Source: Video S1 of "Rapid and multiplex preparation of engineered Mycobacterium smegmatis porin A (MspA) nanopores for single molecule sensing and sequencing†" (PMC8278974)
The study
The authors make MspA mutant pore proteins in E. coli with a simplified heat and magnetic-bead protocol, then test them in several single-molecule assays.

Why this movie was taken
It tests purified M2 MspA by optical single channel recording. No cells are filmed. TIRF microscopy images an artificial lipid bilayer between a droplet (KCl, EDTA, calcium dye Fluo-8 and M2 MspA) and a hydrogel containing CaCl2. Calcium passing through an inserted pore binds Fluo-8 and gives a bright spot. The applied voltage is a 1 Hz square wave of ±100 mV. After a title card, the left panel is the grey fluorescence image, with a red dashed circle and a white scale bar (20 µm in the related figure; not labelled in the movie). At right are plots of fluorescence intensity (FI, a.u., green) and voltage (mV, white) against time in seconds, with a red vertical line; the axis runs from 0 to about 11 s.

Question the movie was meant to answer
How does the fluorescence of the spots behave while the voltage alternates, and do they behave as pores or as static fluorescent contaminants?

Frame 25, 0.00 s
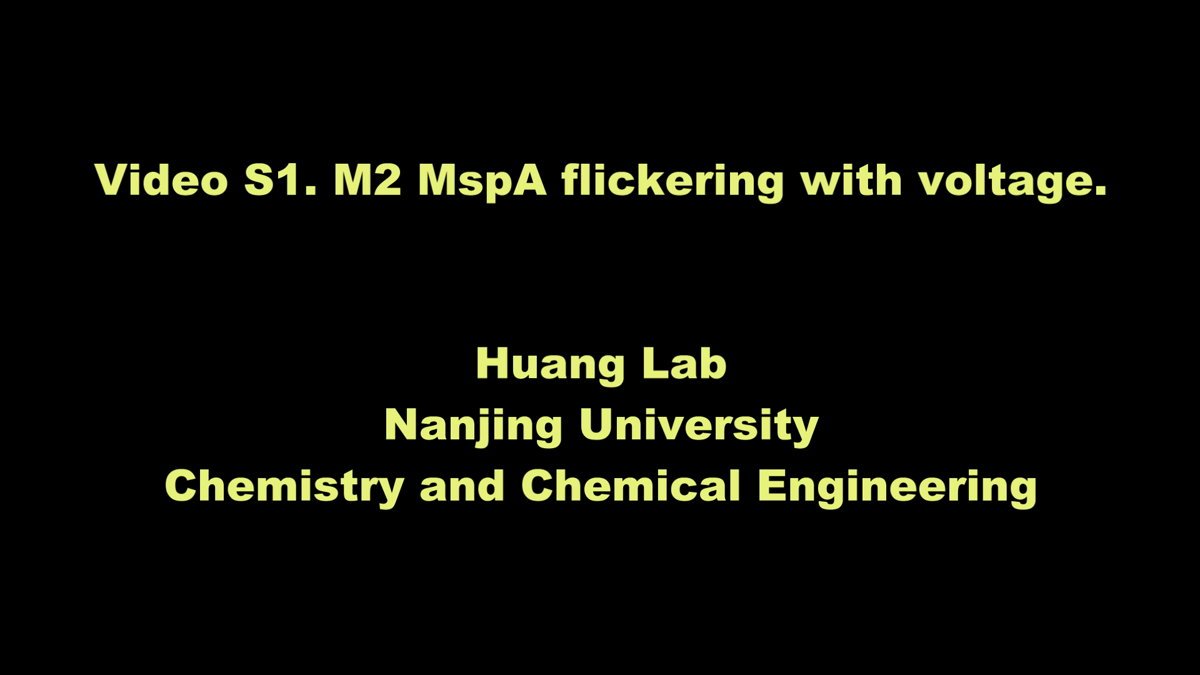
The system is a purified bacterial porin working in an artificial membrane. In other work, MspA is a goblet-shaped octamer from the mycobacterial outer membrane whose β-barrel spans the bilayer and narrows to a constriction about 1 nm wide. The M2 mutant replaces acidic residues there with neutral ones and adds positive charge elsewhere in the lumen, which helps DNA enter. Here each inserted pore should be a water-filled path between the calcium-rich hydrogel and the droplet holding Fluo-8. Calcium emerging into the droplet binds Fluo-8 and makes it fluoresce, while EDTA chelates calcium that spreads away, so each pore should light only a small patch of dye at its mouth.

The ±100 mV square wave tests this. One polarity should drive calcium into the droplet and the other oppose it, so a conducting pore should brighten and dim once per second even if it stays open throughout. A stuck fluorescent contaminant should ignore the voltage. A spot that follows it would report calcium flux, not the protein itself, which is unlabelled.

No membrane or pore is visible yet: the frame is a title card. Its phrase "M2 MspA flickering with voltage" states the authors' conclusion, which the coming frames must support.

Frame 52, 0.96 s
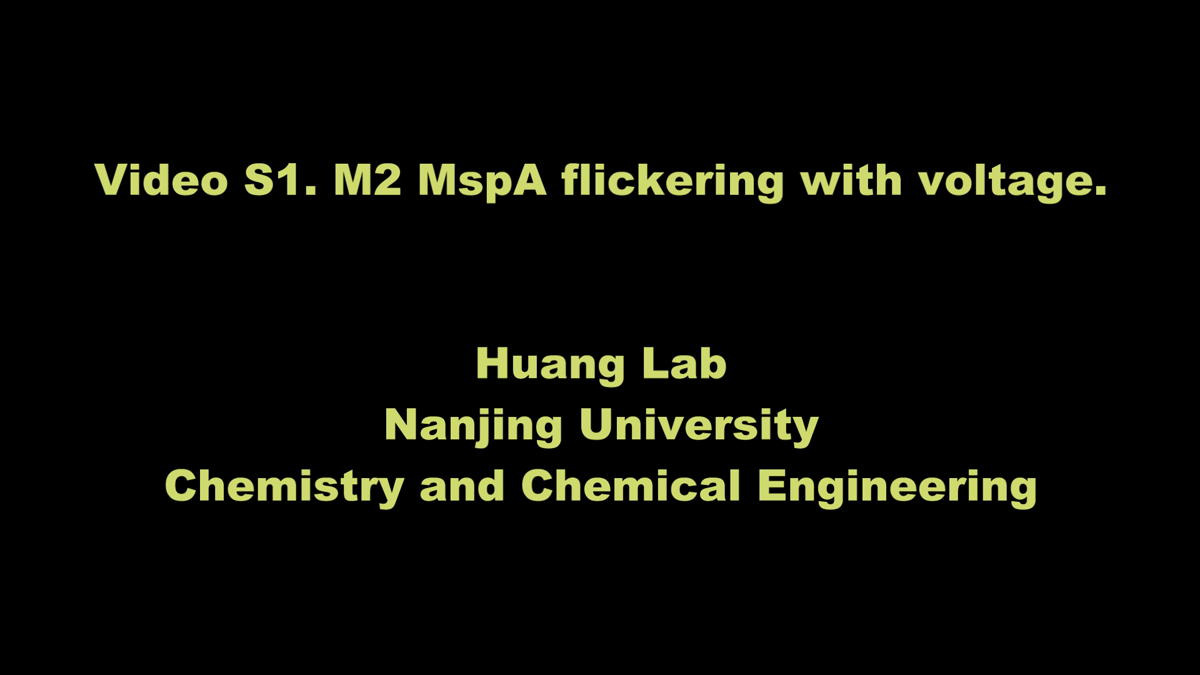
The bilayer and its pores are still out of view, so this interval says nothing yet about how M2 MspA behaves. The title card stays fully lit and only starts to dim at the very end, an editing transition and not a fluorescence change, and no calcium flux or voltage cycle can be read from it. The recording keeps its own time axis, so the seconds spent on the card should not be counted as voltage cycles. Whether spots follow the ±100 mV square wave, as calcium-conducting pores should, or ignore it, as stuck contaminants would, remains untested until the membrane appears.

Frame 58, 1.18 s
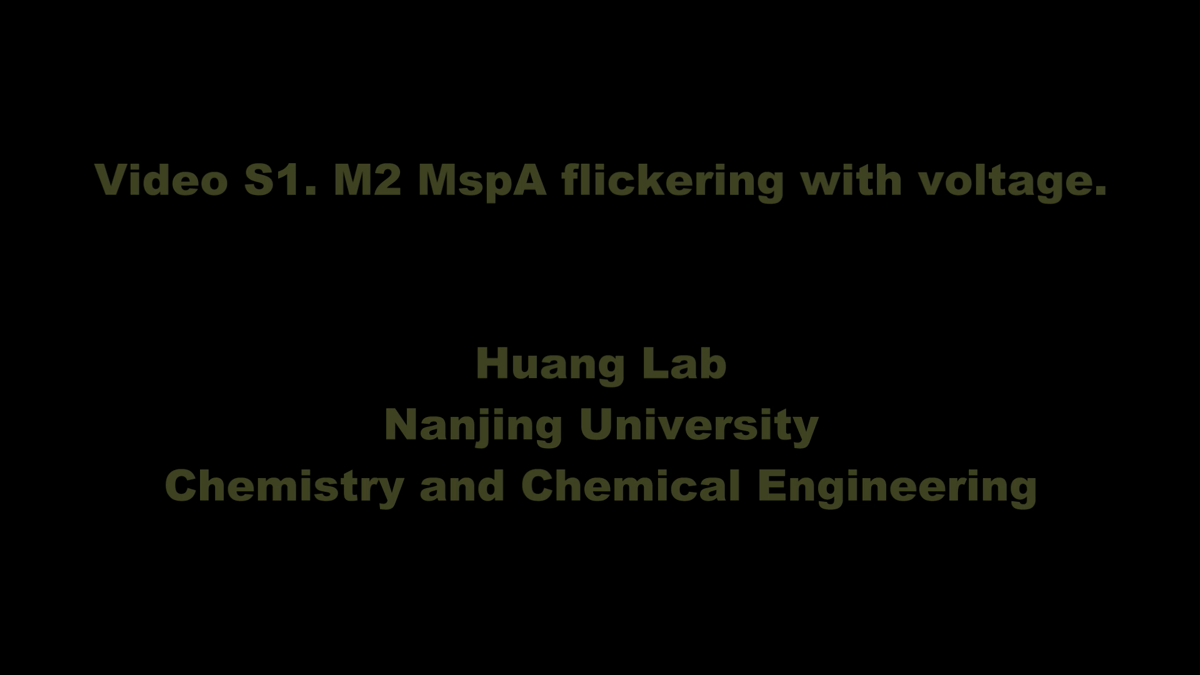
M2 MspA and its bilayer are still not in view, so nothing about calcium flux through the pores can be learned from this interval. Only the title card dims, steadily and all at once.

One expectation can be set before the membrane appears. Calcium should cross a pore about 1 nm wide, bind Fluo-8 and be captured by EDTA within milliseconds, going by the known kinetics of such dyes and chelators. Each half-cycle of the 1 Hz square wave lasts 0.5 s, so a conducting pore should probably switch soon after each voltage step and then hold a plateau. A slow drift unrelated to the steps would point instead to bleaching or a change in focus.

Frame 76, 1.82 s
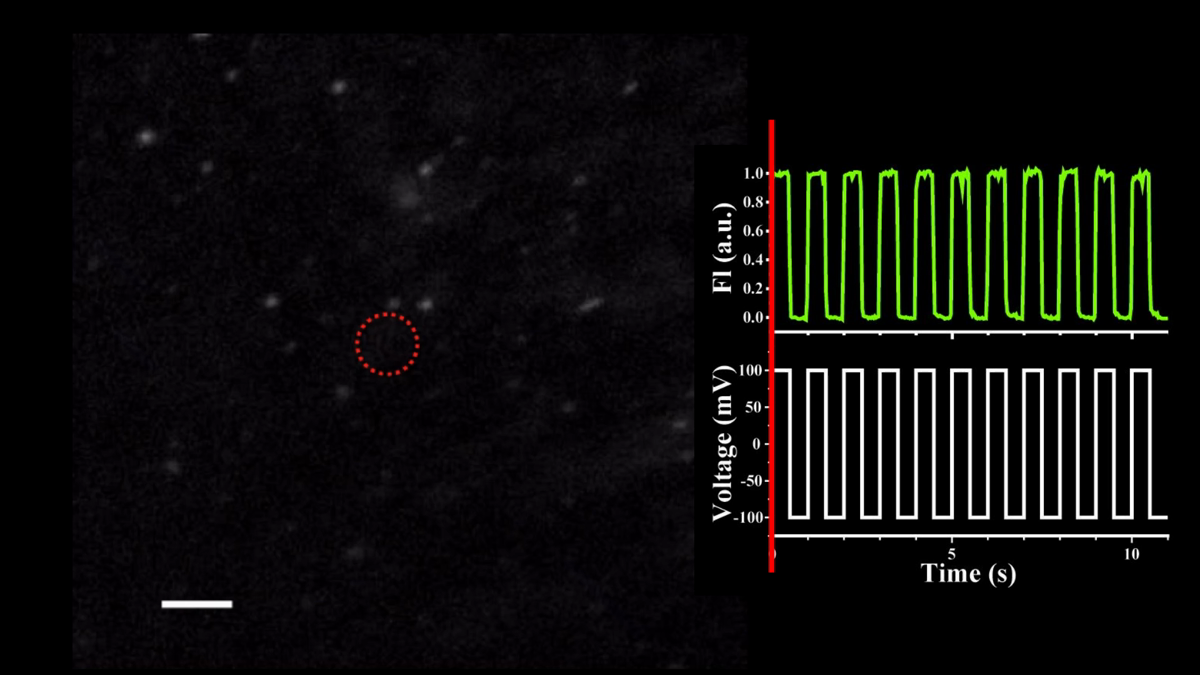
The plotted recording, presumably from the circled site, indicates an M2 MspA pore passing calcium mainly at one polarity: Fluo-8 fluorescence is high at +100 mV and low at −100 mV in all eleven cycles. It switches within about 0.1 s of each step and then holds a plateau, as expected if field-driven calcium sets the signal rather than slow dye accumulation. A brief dip near 5 s could be a partial closure or noise. Because the trace is normalised, zero need not mean no flux, and its steadiness cannot by itself exclude bleaching.

The bilayer itself does not yet confirm this. The circle is dark although the time marker sits at 0 s, where the trace is high, so image and plot may be slightly out of step here. Faint spots persist elsewhere while the circled site is dark; they are probably stuck contaminants, but leaky pores remain possible until the voltage visibly switches.

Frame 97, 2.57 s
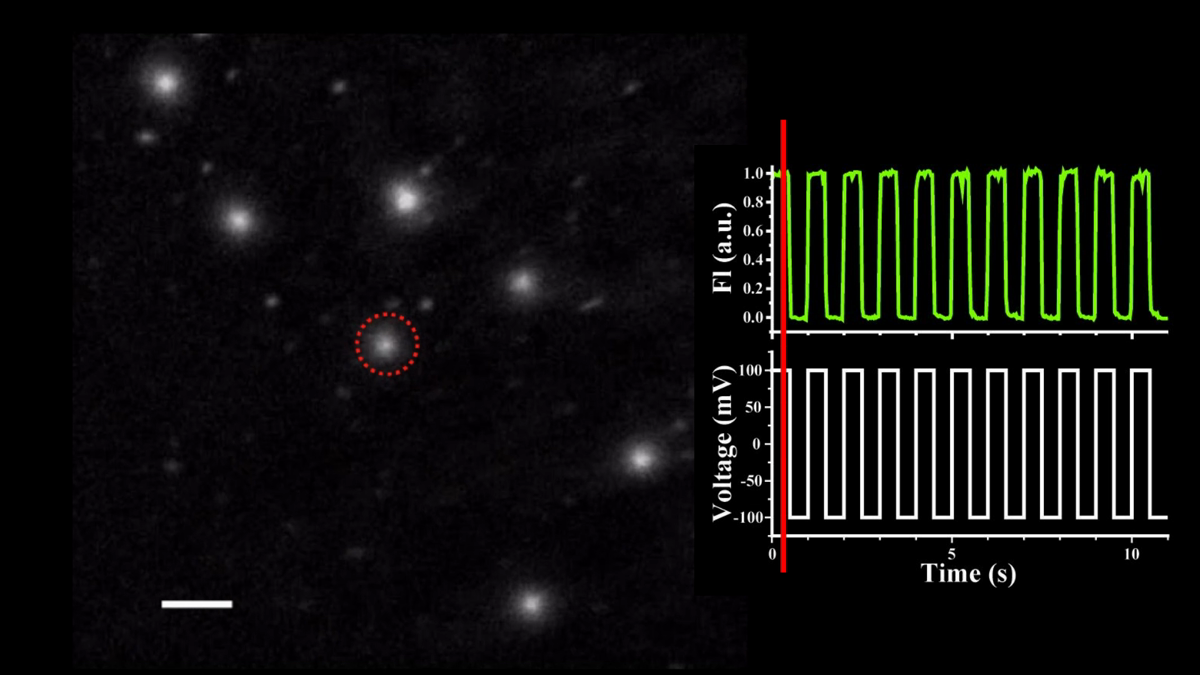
Seven sites in the bilayer, including the circled one, begin passing detectable calcium together, going from dark to bright between one frame and the next. Independent insertion of seven pores at one instant is very unlikely; more plausibly, M2 MspA pores already in the membrane are responding to a shared drive, the positive voltage. Each glow is about 5 µm wide at half height around a pore about 1 nm wide, so it reports a cloud of calcium-bound Fluo-8.

The faint neighbouring spots stay unchanged, which strengthens their reading as contaminants. A weak haze at the site above the circle fades by about half before that pore lights up, perhaps calcium-bound dye left from earlier conduction.

The site to the upper right of the circle loses about a third of its glow for a single frame while the other six hold, a first sign that one pore can vary alone. In the last frame six of the seven sites dim by roughly 10-30%, most in the circle, though the plotted voltage stays high. A fall shared so widely points to the common drive starting to fail, perhaps with an extra local loss in the circle, rather than to bleaching. Onset lags the plot by roughly 0.1 s, consistent with misalignment. Reversibility awaits the negative step.

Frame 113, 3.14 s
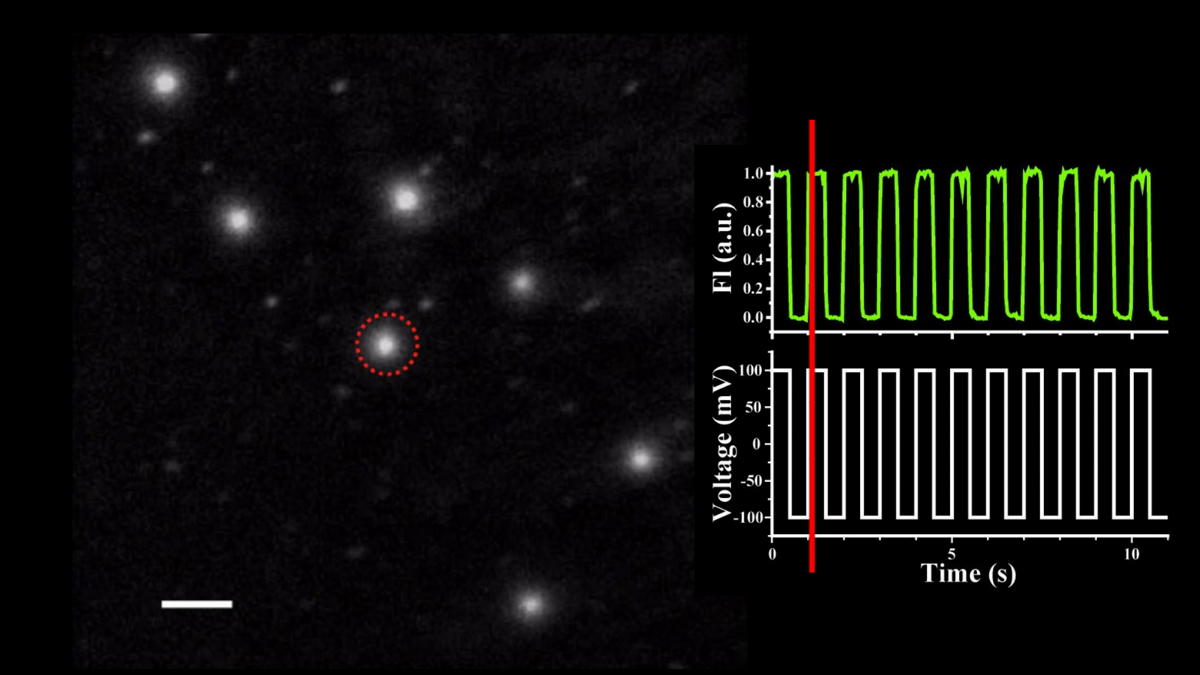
The M2 MspA sites now show reversibility: all seven stop delivering detectable calcium together, then resume at the same places about half a cycle later. Each switch takes about 0.1 s or less, so Fluo-8-bound calcium clears quickly by diffusion and EDTA capture once supply stops. Irreversible bleaching or protein loss cannot explain such a return, while the faint neighbours stay lit throughout, as contaminants would. Reversed drive on still-open pores is the simplest cause; closure at −100 mV is possible, since dark pores do not report current.

The circled site returns to its earlier plateau, so its dimming just before the dark phase belongs mainly to the shared shutdown and is not permanent bleaching. It then dips by about a quarter for about two frames and recovers while the other six hold, so a brief local loss of calcium flux, by partial gating or a transient block, is likely there. Weak haze lingers at the site above the circle and fades through the dark phase, consistent with residual calcium-bound dye.

Both switches slightly precede the plotted steps, so the previous note's onset lag was not a real pore delay but imprecise alignment.

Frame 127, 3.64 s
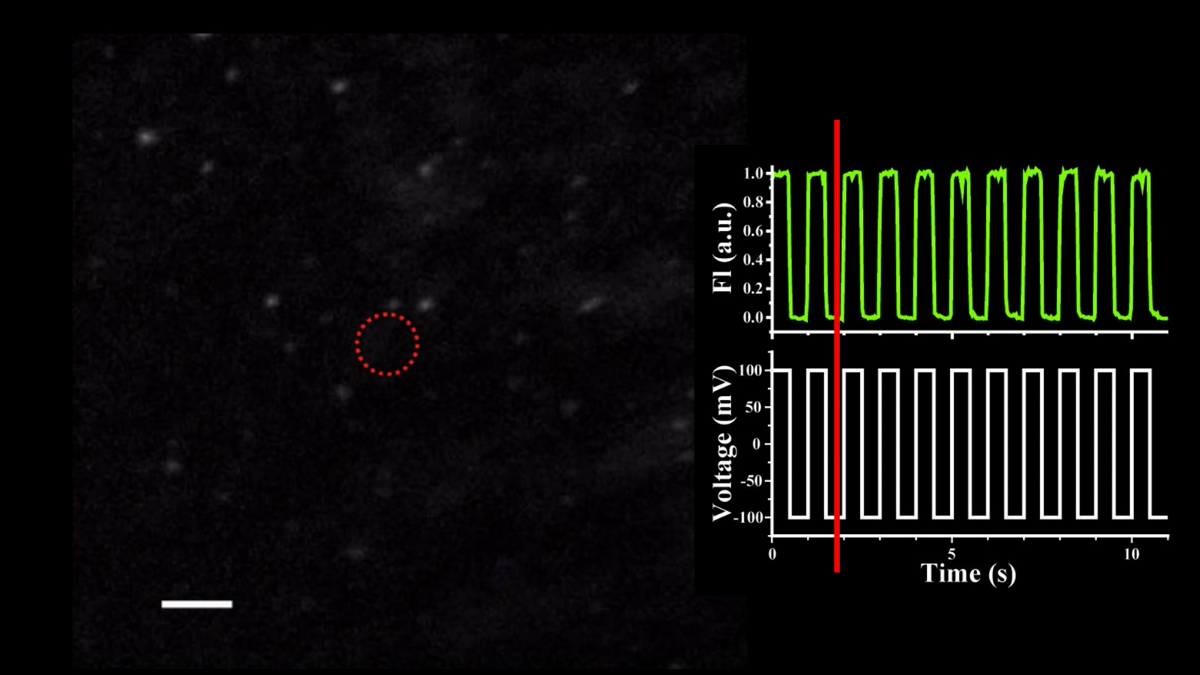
The M2 MspA sites complete a second conducting phase and then lose their Fluo-8 glow together, within about 0.1 s on the recording's axis and close to the plotted step to −100 mV. The bilayer then stays dark at all seven sites while the faint neighbours persist, so the repeat strengthens the case for voltage-driven calcium entry through inserted pores, and for contaminants that ignore the field.

The site above the circle behaves individually: midway through the positive phase it loses about 40% of its glow within two frames and recovers only partly, in fits, while the other six hold nearly steady. A shared voltage or illumination change cannot explain that. Partial gating or a transient block of that pore would, as would loss of one of two overlapping pores, but optical data alone cannot choose.

Haze at this site again outlasts the switch, but it starts weaker than after the first round, when the pore was bright to the end. A glow that scales with the preceding flux suggests calcium-bound dye left by that pore; a slight calcium leak or an out-of-focus contaminant is possible. The circled site holds its brightness until the shutdown.

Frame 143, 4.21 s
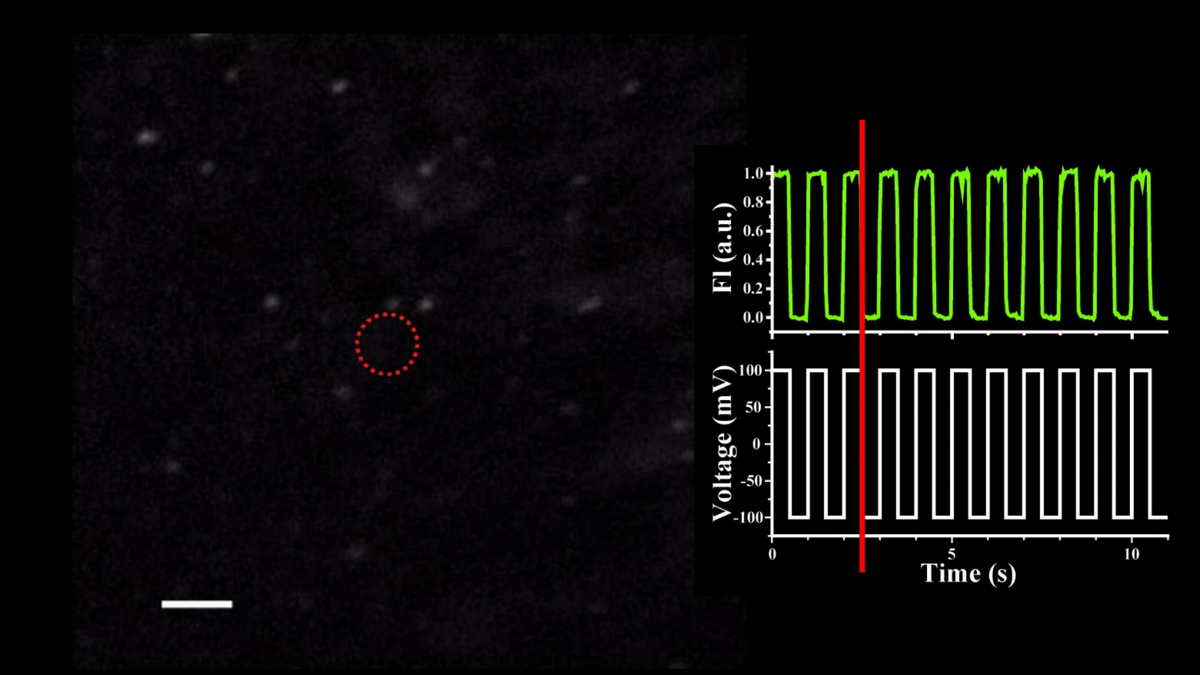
The M2 MspA sites complete a third round of calcium entry: all seven light together near the step to +100 mV and go dark together near the step to −100 mV, while the faint neighbours stay lit as contaminants should. The same places respond each time, so these are stable inserted pores rather than proteins arriving and leaving.

The site above the circle starts this phase at full brightness, so its earlier drop was reversible, which argues against my suggestion of permanent loss of one of two pores. It then loses about a quarter of its glow for a single frame and is fully bright again before the voltage reverses. Such a flicker under steady voltage fits random partial gating or a transient block better than a fixed response to voltage. A site near the membrane's right edge also weakens, by about 40% over several frames, and mostly recovers before the reversal, independently of the others.

Haze at the fluctuating site is stronger just after this switch than after the previous one, when the pore had ended in a reduced state, which favours lingering calcium-bound dye over a static contaminant.

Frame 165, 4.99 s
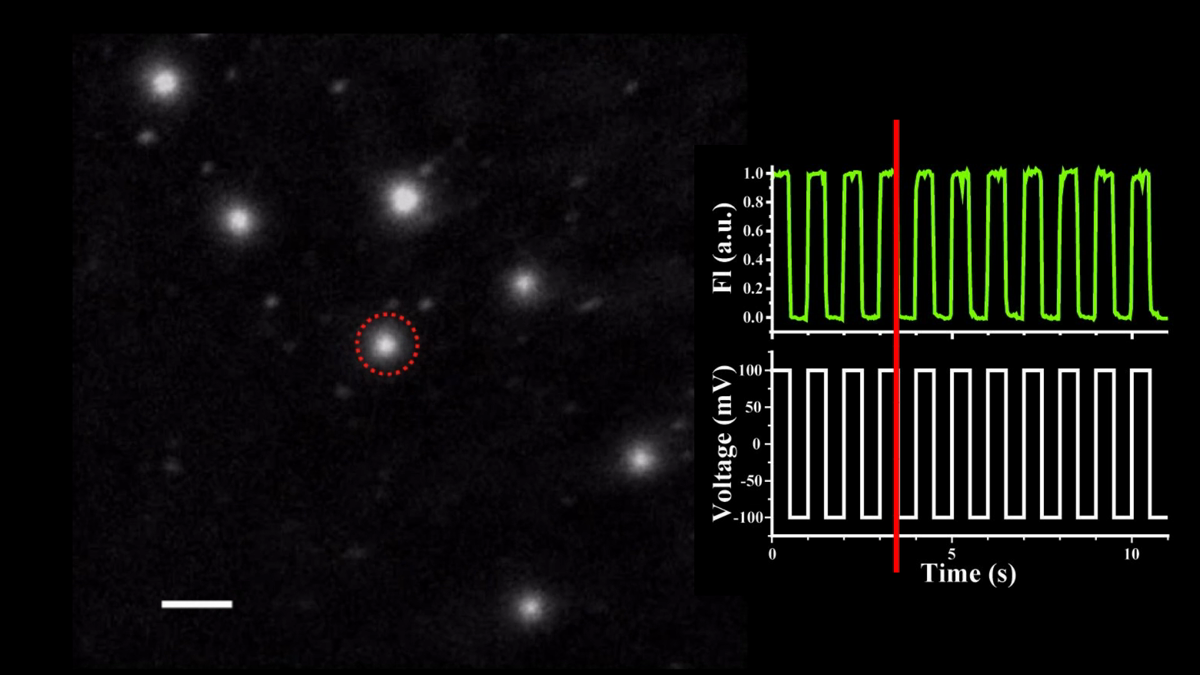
The M2 MspA sites stay nearly dark for the rest of the negative phase, then all seven resume calcium entry together near the next positive step and remain lit until close to its end. This fourth round at unchanged places again fits stable pores driven by the field, while the faint neighbours ignore the switch.

The onset is caught partway, with every site still below its plateau in the first lit frame and full in the next. The site above the circle rises with the others and stays bright, so there is no sign of a carried-over low state or of slow filling of its calcium cloud.

The site to its left now varies alone: it weakens in steps soon after lighting, falls by about a third, and is back at full brightness before the phase ends, while the other six hold under the same voltage and illumination. A second site with a reversible local loss of calcium flux makes partial gating or a transient block more general than one odd pore.

Haze above the circle weakens before the positive step, which argues further against a static contaminant. Because the other sites clear much faster, a declining calcium leak or locally trapped dye seems likelier than ordinary diffusion.

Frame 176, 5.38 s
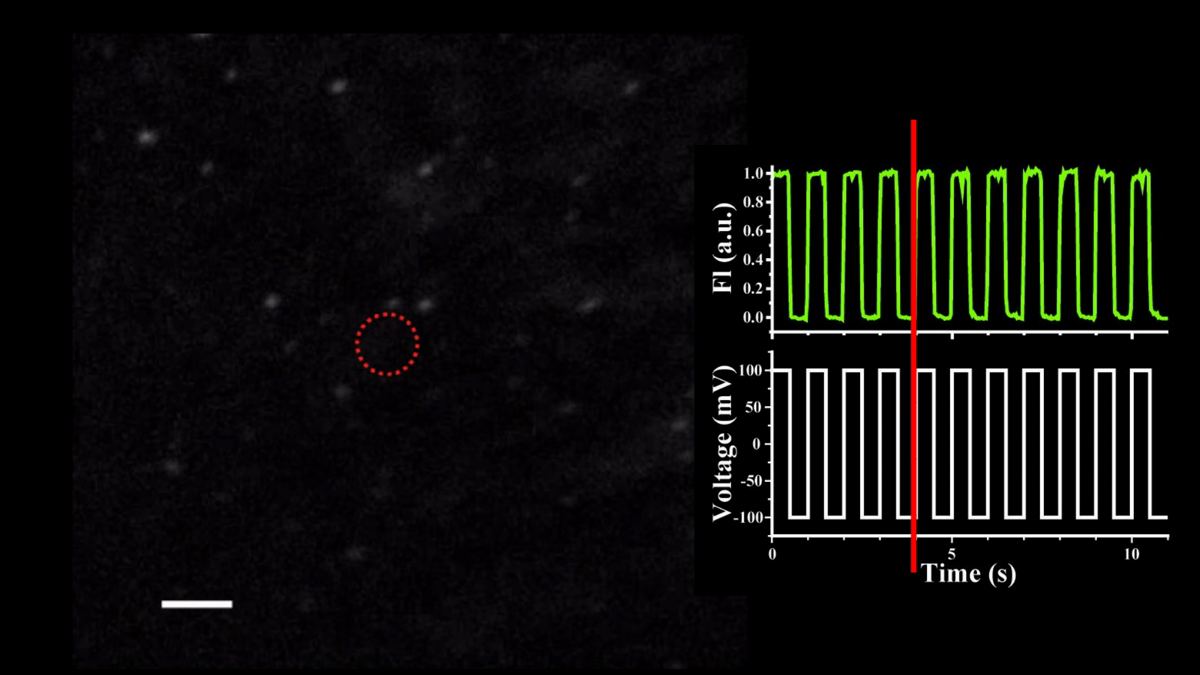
The M2 MspA sites stop delivering detectable calcium together, within about 0.1 s, and stay dark through almost the whole negative phase, so the fourth round ends like the earlier ones. None of the seven flashes back on before the next positive step, so brief openings to calcium entry at −100 mV are not apparent at this time resolution. The faint neighbours persist, as contaminants should.

The site above the circle again leaves haze. It starts strong, as after the other rounds in which this pore was bright to the end, and stronger than after the second round, when the pore ended reduced. The haze then fades steadily over about 0.4 s. Scaling with the preceding flux and steady decay favour leftover calcium-bound dye over a constant leak through a fixed opening, though a weakening leak remains possible. One guess is that anionic Fluo-8, driven into the hydrogel during the positive phase, lingers there bound to abundant calcium; the movie cannot tell which side of the bilayer glows.

